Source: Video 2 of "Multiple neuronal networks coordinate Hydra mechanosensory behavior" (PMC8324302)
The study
The authors hold living Hydra vulgaris, a small freshwater cnidarian with a diffuse nerve net, in microfluidic chambers about 110 µm tall. They press on the body with a small air-driven valve and image calcium in neurons or epitheliomuscular cells, in whole animals and in animals with body regions cut away.

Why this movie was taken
It is the no-stimulation recording of a normal, uncut animal, for comparison with animals touched by the valve (printed label "No stim"). Neurons express the calcium sensor GCaMP6s (green, brighter when calcium rises). Single widefield view; the methods for such recordings give a 4× objective and about 16 frames per second. A dashed blue circle, drawn in the first frame, marks the peduncle (the aboral, foot-end region), at the top of the view. The blue trace below is the calcium signal from that region, drawn for the whole recording; a grey vertical bar moves along it and appears to mark the current time. Playback about 100×; no clock or scale bar is printed.

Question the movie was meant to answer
Without a touch stimulus, when and where does neuronal calcium change, and what does the body do meanwhile?

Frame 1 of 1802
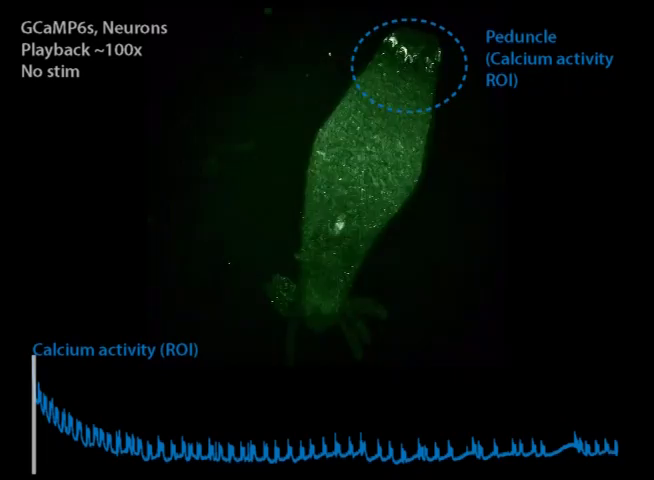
This Hydra is a two-layered tube of epitheliomuscular cells, with a separate diffuse nerve net in each layer (PMC10942621). Its foot and peduncle lie inside the circled region, and its mouth and tentacles are at the opposite end. In other Hydra studies, contraction-burst (CB) neurons fire together along the body and drive the muscle processes that shorten the animal, while separate rhythmic-potential networks are linked to elongation and other movements. A dense band of unusually large neurons sits in the peduncle just above the foot (PMC10942621) and belongs to this contraction circuitry, so calcium there is a useful readout of contraction bursts. GCaMP6s reports calcium entering neurons as they fire, but slowly, so it blurs individual spikes. With no touch, the recording asks what rhythm the net generates by itself, the baseline for judging valve-evoked responses.

The animal is now fairly elongated, tapering toward a narrow oral end with the tentacles spread, so it is not in a full contraction. Neurons appear as fine speckles along the column and are brightest near the foot. One still frame cannot separate active firing there from dense or strongly labelled cells. The pre-drawn trace shows repeated peduncle calcium peaks, closely spaced early and generally sparser later. Its early sinking baseline may reflect bleaching as well as settling of the animal.

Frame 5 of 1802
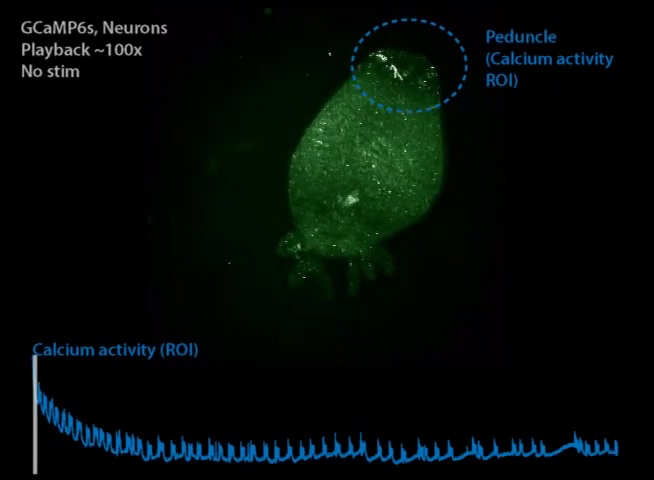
The animal has contracted without any touch: the column shortened by about a third and widened into a barrel, drawing the mouth end toward the foot. The foot end moved less, and the tentacles also look shorter. The most likely cause is a spontaneous contraction burst, in which CB neurons drive the longitudinal processes of the ectodermal epitheliomuscular cells. Fluid held in the gut cavity, together with the chamber's fixed height, would make a shortening body bulge sideways.

Most of the shortening was complete within three movie frames, roughly ten seconds at typical playback rates, so the individual pulses expected within a burst cannot be separated here. Speckles around the mouth and tentacle bases are more conspicuous, but contraction also packs neurons together, so this is not proof of raised calcium. The peduncle shows no clear overall brightening, and because it shifted within the circle, movement could also affect its trace if the region was fixed.

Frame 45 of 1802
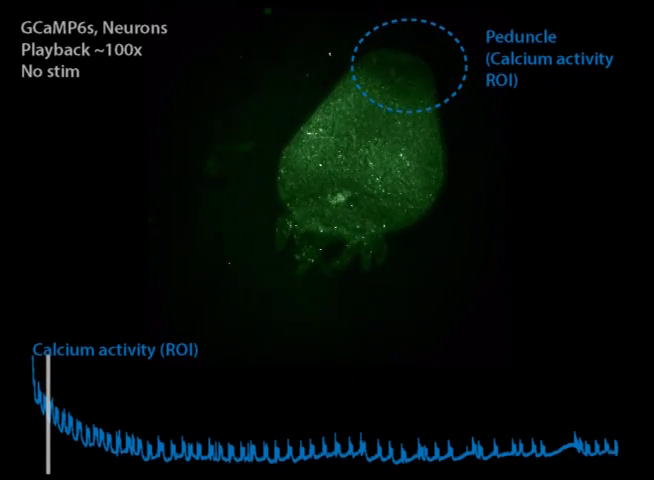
Without touch, the animal relaxes and then contracts again, while a group of peduncle neurons switches between high and low calcium. These cells dim as the column and tentacles lengthen, then flare together in two further episodes as the body becomes a short barrel. This corrects my reading of the earlier contraction: the bright peduncle cells were active then, because they later nearly disappear while the foot stays in place, which movement or dense labelling alone would not explain.

The peduncle is now dim again, yet the body is about as short and wide as it has been. The likely reason is that muscle tension outlasts each neuronal calcium rise, so successive CB pulses keep the animal contracted. In the latest episode the cells light while the column is still shortening, and it is shortest about four movie frames (roughly 13 seconds) later. That order fits CB neurons driving the longitudinal muscle, but the first moment of firing and of shortening falls within a gap too short to resolve here. Many column speckles persist throughout, so they are less informative about firing.

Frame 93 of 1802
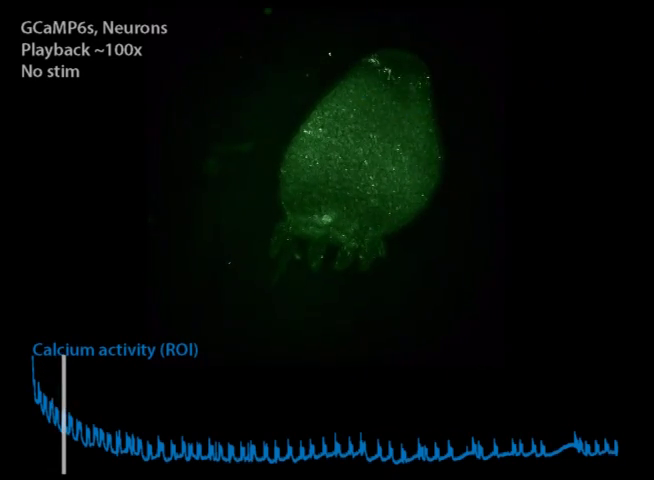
The untouched net keeps producing contraction bursts. The same peduncle neurons flare at least three times: strongly twice, then more weakly now, with near-dark gaps between. Because the bright cells reappear in almost the same arrangement, a fixed group is probably recruited each time, as expected of electrically coupled CB neurons that fire together in other Hydra studies.

The clearest mechanical cycle comes first: with the peduncle dim, the column narrows and the mouth end and tentacles extend. The column then shortens into a barrel as the peduncle flares. Later length changes are small, so the next bursts probably arrive before the muscle fully relaxes, holding the animal partly contracted. Some column neurons also look brighter at the first flare, but packing by contraction could contribute.

The trace shows these bursts riding on a still-falling baseline, and the column also looks somewhat dimmer. Bleaching could explain this without any loss of neuronal activity, since the bursts continue.

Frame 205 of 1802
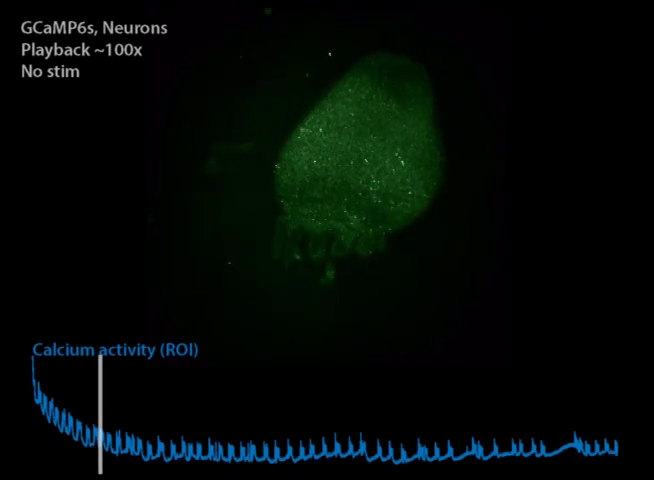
The untouched net fires five contraction bursts, roughly 20 to 30 movie frames apart, while the body stays contracted. The same peduncle arc lights each time, stays bright for about 5 to 15 frames and goes nearly dark between bursts, supporting repeated recruitment of one coupled CB group rather than a wandering source of activity. The longer bright phases are probably trains of CB pulses blurred by the slow GCaMP6s signal.

The column is widest about four frames after the peduncle lights and relaxes only slightly in the gaps before the next burst arrives. Scattered column and oral neurons brighten with a similar short delay, most clearly in the third burst. That fits firing that reaches the whole body, though packing by contraction could contribute.

Meanwhile the animal empties its gut. The bright patch carried inside the oral column since the start moves to the mouth, emerges between the tentacle bases and now lies just beyond the tentacle tips. It is therefore expelled gut content, probably autofluorescent food remains rather than neurons, and the repeated contractions may help to squeeze it out. Other Hydra studies tie egestion to an endodermal network, RP2 (PMC7452734), but nothing here separates that network's activity.

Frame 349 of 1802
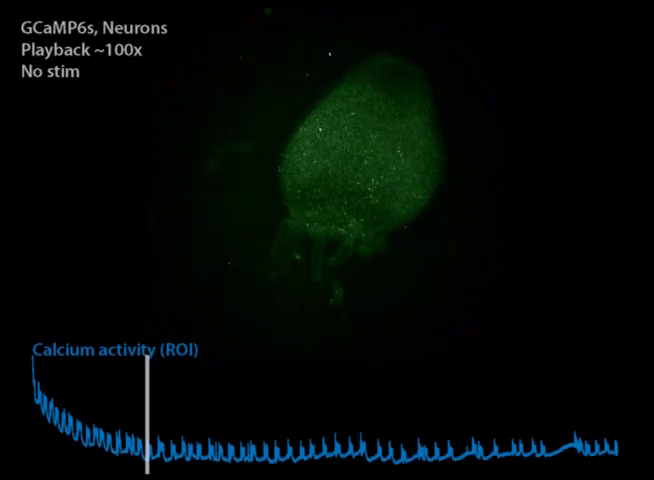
The untouched net fires six contraction bursts, about 16 to 32 movie frames apart, and the animal relaxes only a little between them. The familiar peduncle neurons flare each time and go nearly dark again.

The strongest burst shows the order within the net. The peduncle arc peaks first. About four frames later it is fading, and scattered neurons throughout the column and around the tentacle bases flash together, then dim. The animal's length hardly changes between those moments, so packing alone cannot explain the flash, and these neurons probably join the burst after the peduncle. In other Hydra work the peduncle circuit also fires first at the start of a contraction burst, before the body circuit joins it (PMC8144215).

The tentacles follow a cycle that the column barely shows: they lengthen while the peduncle is dark and are short around each flare. They are already short just before the strongest flare, because the preceding burst is only about 16 frames old and its tension remains.

The trace's baseline is levelling off while its peaks continue, which fits slowing bleaching or a more settled animal better than fading neuronal activity.

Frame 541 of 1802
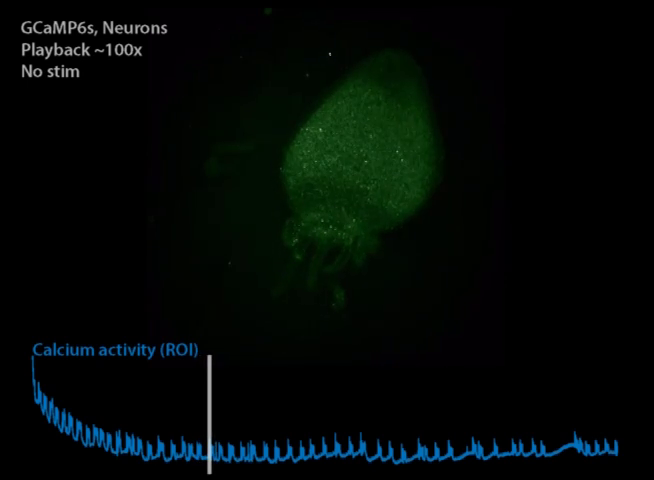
The untouched net keeps its rhythm: the familiar arc of peduncle neurons flares six times, mostly 24 to 36 movie frames apart, slower than at the start, and is dark again now. The trace's baseline is nearly flat, so the same CB group is still being recruited as bleaching slows.

After each flare the oral end changes more than the column. The tentacles lengthen in every gap and are short again by the end of the next flare, while the column slims by only a few per cent. After the last flare the head region also narrows and pushes out from the wider column. Relaxing longitudinal muscle probably contributes, perhaps with circular endodermal processes squeezing the head region, though bending could also alter its outline.

Before the fourth flare, speckles around the tentacle bases brighten while the peduncle is dark and the tentacles are extended. Packing explains that poorly, so it may be local firing outside the CB group; other Hydra studies describe a separate subtentacular network linked to nodding. Focus could contribute, and no clear nod is visible.

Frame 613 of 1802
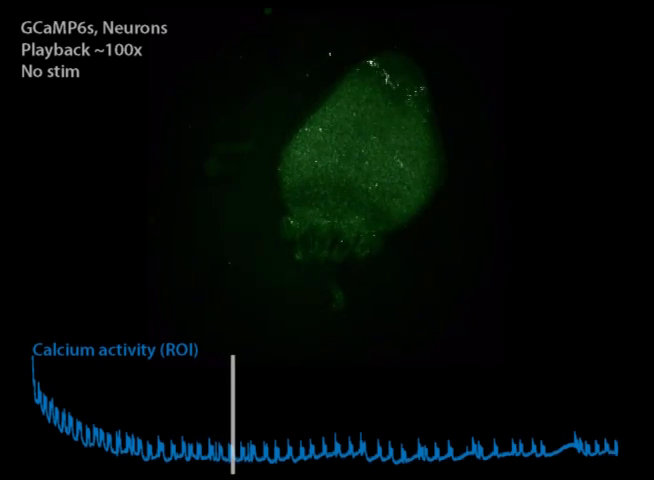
The untouched net fires three contraction bursts about 30 movie frames apart, and the oral end follows them closely. The tentacles are extended while the peduncle is dark and short by the time its CB neurons are in full flare, three times in a row including now. The head region also draws back toward the column. These matched cycles strengthen the idea that bursts reach oral muscle, perhaps through CB neurons along the body. The tentacles start to draw in within about four frames of the arc lighting, just before the current flare as well as with it, so the order of firing and shortening is still unresolved.

The column hardly changes length, probably because its longitudinal muscle never fully relaxes between bursts, leaving the tentacles and head the most room to re-extend.

Scattered neurons in the column and around the tentacle bases stay visible, some brightly, while the peduncle is dark. Some may belong to networks outside the CB group, but steady labelling or movement into focus could explain this too.

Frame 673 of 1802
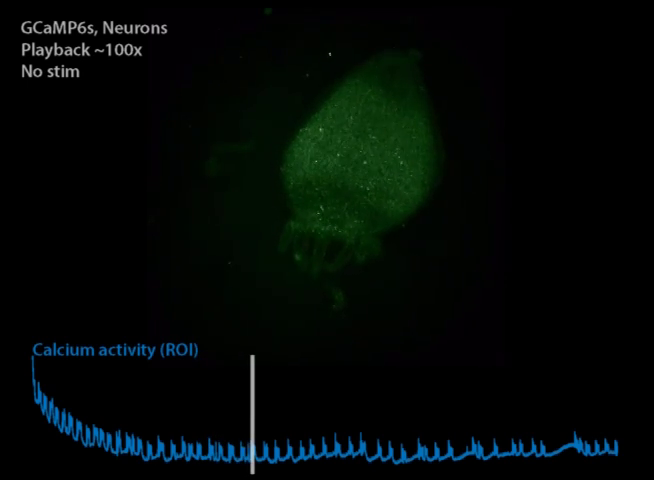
The untouched net fires twice in quick succession, and the second time the peduncle and the oral end part company. First the familiar cycle repeats: the CB neurons go dark, the tentacles slowly lengthen, and they are stubs again when the arc flares. About 16 frames later the whole arc flares again, just as brightly, but briefly. The tentacles are still extended then and stay extended afterwards, and the column does not broaden clearly. So peduncle firing does not always shorten the oral end, which tempers my earlier suggestion.

A likely reason is that this burst stayed in the peduncle. In other Hydra work the foot circuit can fire alone and contract mainly the foot, independently of the body circuit (PMC8144215). A pulse too brief to move the rest of the muscle is the main alternative.

The peduncle is now dark and the tentacles remain partly extended. A small knob of foot tissue has appeared beyond the arc, probably because the foot is shifting its hold or beginning to extend. Neurons near the tentacle bases stay bright, so some may be active outside the CB group, but the narrowing head also packs them together.

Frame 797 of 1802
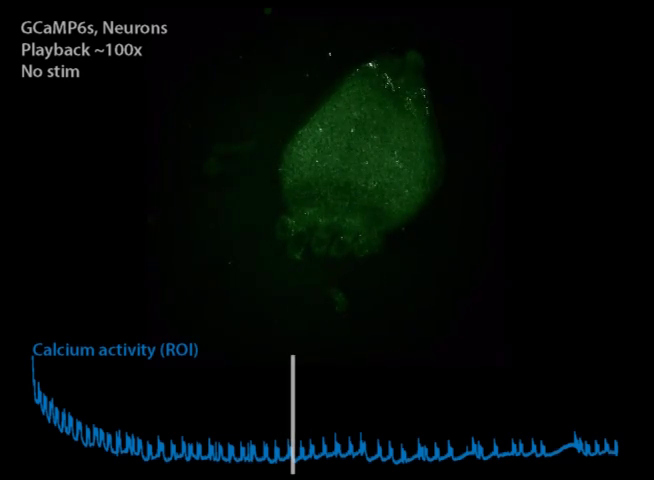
The untouched net fires four contraction bursts, about 28 to 44 movie frames apart, and the tentacles shorten with the peduncle each time. They lengthen while the CB neurons are dark, become short, thick stubs around each flare of the familiar arc, and are short at the current flare. The third flare is the brightest of the four and very brief, with a faint second flash about eight frames later, probably two pulses of one burst. The tentacles are still drawing in at the first flash and are stubs at the second, so the peak of peduncle calcium comes before the peak of shortening.

The tentacles re-extend within about 20 movie frames, roughly a minute at typical playback rates, while the column barely changes length. The tentacles therefore probably relax sooner than the column, whose tension seems to carry over between bursts.

Speckles near the tentacle bases are bright early and fade while the peduncle stays dark. That makes steady labelling a weaker explanation, though focus and packing could still contribute.

The expelled gut material stays put beyond the tentacles as they withdraw, as expected for something no longer attached to the animal.

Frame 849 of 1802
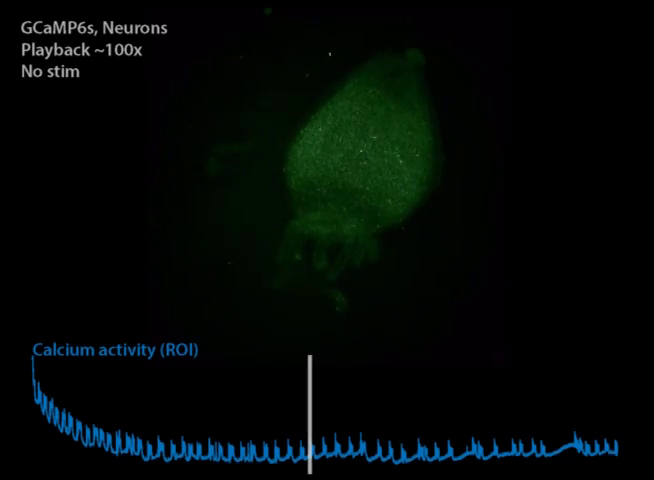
The untouched net completes one more contraction burst, and the oral end shows a fast contraction followed by slow recovery. After the earlier flare, the peduncle's CB neurons go dark and the tentacles lengthen over about 26 movie frames. They are stubs again within about eight frames, as the same peduncle arc flares about as strongly as before and then fades, and they are now partly re-extended with the arc dark. This asymmetry fits active shortening by longitudinal muscle, then slower relaxation, perhaps helped by pressure from fluid in the gut cavity. The column takes a small part: it slims between bursts and broadens at the flare.

Scattered neurons in the oral region are bright at both flares, then dim while the tentacles are still fairly short. Packing alone therefore explains them less well, and oral neurons probably join the burst, though focus could contribute. One speckle near the tentacle bases is bright while the peduncle is dark, so activity outside the CB group remains possible.

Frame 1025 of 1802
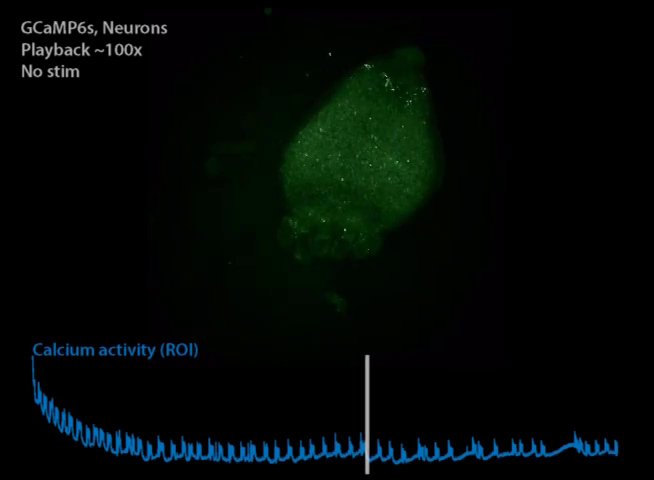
The untouched net fires five contraction bursts, counting the current one, about 30 to 45 movie frames apart, and each runs in the same order at the oral end. When the peduncle arc first lights, the tentacles are usually still partly extended and few oral neurons stand out. Four to eight frames later the tentacles are stubs and more neurons around their bases are bright. In the current burst, caught late, the arc is bright, many oral neurons and some in the column are bright too, and the tentacles are stubs.

Flares with long tentacles and flares with stubs are therefore different moments of similar bursts, not bursts that do or do not reach the head. All five end with the animal shortened to a similar length. The delay fits firing that begins in the peduncle and then involves the oral net, although packing of the shortened oral end may sharpen its speckles.

The tentacles are also short for a few frames after the arc goes dark, so their tension probably outlasts neuronal calcium as well. The trace's baseline rises gently here, possibly from slight peduncle movement rather than more firing.

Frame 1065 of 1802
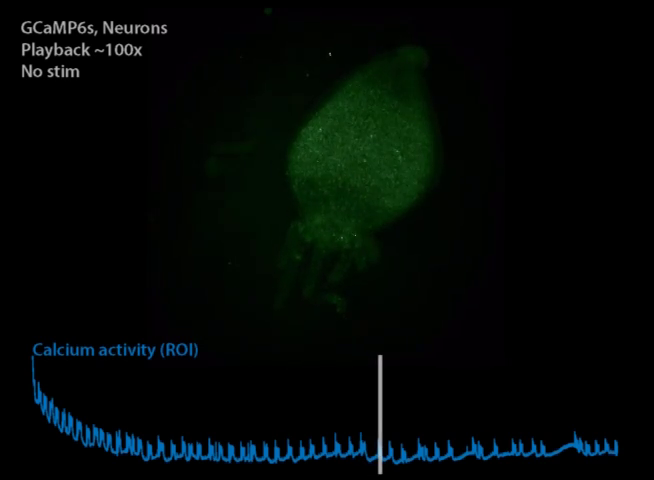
The untouched net has gone quiet after its burst, and the oral end relaxes. The peduncle's CB neurons and most of the bright oral neurons are dark within seven movie frames. The tentacles have already begun to lengthen by then and are near full extension after about twenty, after which they change little. Much of the recovery therefore comes early, not at the steady pace I described before. The column slims only slightly while the head region narrows, as expected if longitudinal muscle relaxes and gut fluid refills the oral end.

During this quiet period a few neurons at the tentacle bases brighten again, and one or two stand out late while the peduncle stays dark. The tentacles are extended by then, so packing by contraction explains this poorly. Local firing outside the CB group is more likely, though focus shifts remain possible and no nod accompanies it.

The trace has a peak close to now, but no matching flare is visible. A burst may be about to begin, or the bar may be slightly offset from the images.

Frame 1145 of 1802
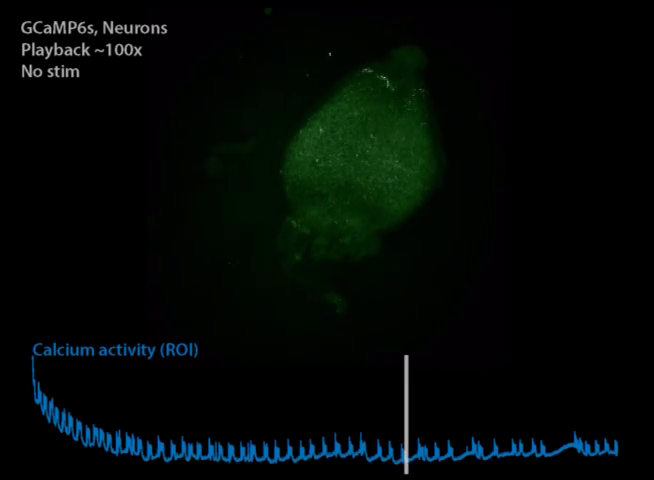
The untouched net fires three contraction bursts about 32 and then 40 movie frames apart, or roughly two minutes at typical playback rates. The familiar peduncle arc flares in all three. The first begins within four frames of the last note, so that burst was indeed about to begin and the time bar runs slightly ahead of the images.

Each time, the tentacles are partly extended as the arc lights or just before and are stubs four to eight frames later. When the peduncle goes dark the tentacles re-extend, again faster than the column recovers its length. At the flares the column broadens by about 4 per cent, especially near the peduncle, leaving the foot as a rounder knob. Longitudinal muscle there is probably shortening while the foot stays anchored.

A few neurons at the tentacle bases brighten during the flares, consistent with oral neurons joining the burst. The bright ones seen before the first burst faded as the tentacles shortened, so packing did not make them bright.

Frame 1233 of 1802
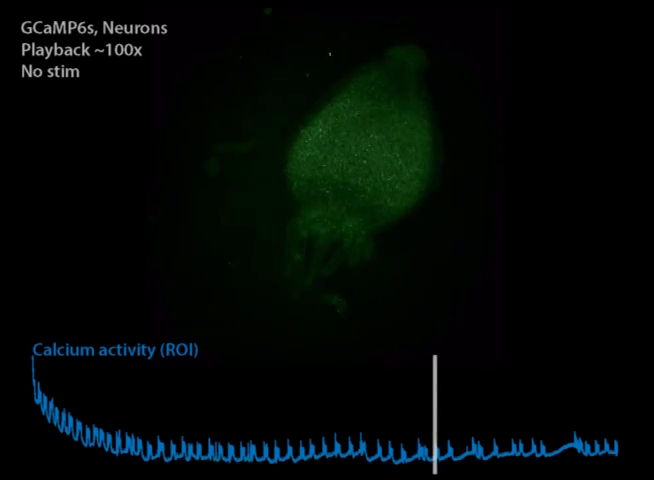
The untouched net rests, then fires a closely paired burst that keeps the oral end contracted. After the last flare, the peduncle's CB neurons go dark and the tentacles re-extend within about 15 movie frames, lengthening little after 30. Nearly 50 frames after that flare they begin to draw in with the arc still dark, and within about four frames the whole arc flares. It goes dark, then the whole arc flares again about 16 frames after the first flare, and four frames later only a short part of it is still bright. The partial arc is therefore the end of a full flare, with some neurons holding calcium longer, rather than a smaller recruitment.

The tentacles are stubs at both flares and lengthen only slightly in the brief gap, so muscle tension probably bridges it. The column is broader throughout. The slight withdrawal of the tentacles before the arc lights suggests that oral muscle or oral neurons can start first after a long rest, although firing between the images could have been missed.

The arc is now dark and the tentacles are long again, so the muscle recovers quickly once firing stops.

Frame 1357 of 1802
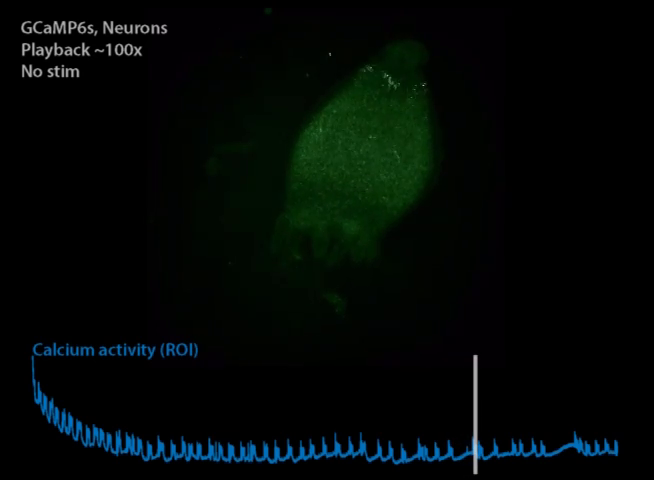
The untouched net fires two contraction bursts at its usual spacing of about 36 to 40 movie frames, pauses for about twice as long, then fires again. The whole peduncle CB arc flares in both of the first two, with the tentacles as stubs, and only part of it is bright at the start or end of the first.

During the long pause the tentacles re-extend and the column slims by about 7 per cent, more than in the shorter gaps, probably because its slower muscle finally has time to relax. The trace's baseline creeps upward then, but no arc lights up, so peduncle movement or faint diffuse calcium are both possible.

Now the arc flares, a few column neurons are bright, and the tentacles are short while the column is still slim. The tentacles began to draw in about four to eight frames earlier, with the arc still dark, as they did before the last paired burst. This is early in the burst, with tentacles shortening ahead of the column. Oral muscle may have its own earlier drive, or a first weak pulse may have fallen between the images.

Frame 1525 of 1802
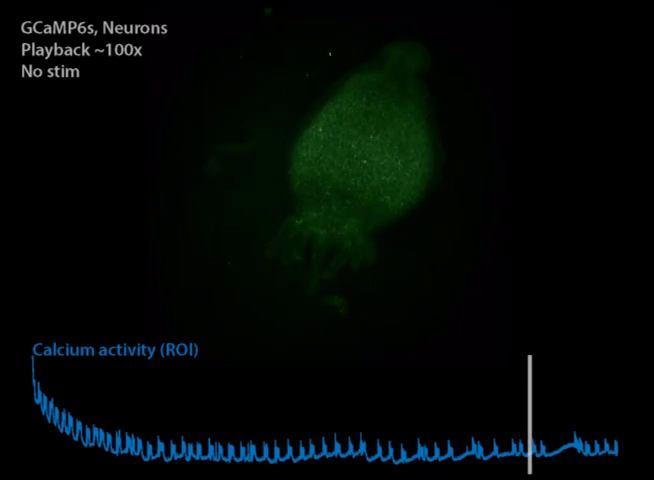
The untouched net follows its current contraction burst with another about 24 movie frames later, then fires three more at wider and uneven gaps. The second burst lights the whole peduncle CB arc at least as strongly as the first, then leaves only part of it bright as calcium falls. The tentacles stay fairly short from one to the next and the column broadens, which supports my guess that the last note caught the sequence early. As after the earlier long rest, a pause has been followed by a close pair.

The arc then goes dark and the tentacles re-extend. They shorten again at each of the later bursts and lengthen in the gaps.

The third burst is unusual: the arc is faint, but many neurons around the tentacle bases brighten as it fades, while the tentacles are stubs, and some stay bright as the tentacles lengthen. The oral net seems strongly engaged although the peduncle is weakly active, and its later activity outlasts the contraction, so packing explains it poorly. Firing outside the CB group is likely, though focus could contribute and no clear nod accompanies it. The last two bursts, about 20 frames apart, again follow a longer gap.

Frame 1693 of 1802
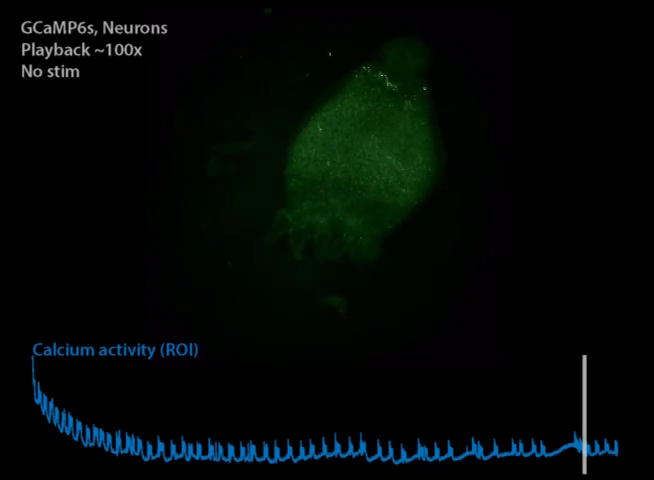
The untouched net fires two contraction bursts, rests for about 100 movie frames (its longest quiet spell so far), then fires again. The whole peduncle CB arc flares in both of the first two. At the second, the arc is bright while the tentacles are still extended, and they are short about eight frames later. The oral neurons are then at their brightest just as the arc goes dark, with the tentacles short, so this is probably a delayed part of the burst, sharpened by packing. Some stay bright as the tentacles lengthen.

During the rest the peduncle stays dark, the tentacles reach full length and the column slims, supporting the idea that its slower muscle needs a long pause to relax. The trace's baseline climbs steadily, then drops back when the animal contracts. As the column narrows and extends, more of its bright tissue enters the measured region while the general brightness there does not rise, so the climb comes from moving tissue rather than from neuronal calcium.

The rest ends with a close pair of flares: a weaker one that shortens the tentacles and broadens the column, and a stronger one about 12 frames later, which is the flare seen now. Bursts resume without touch, so a long quiet spell need not mean the rhythm is failing.

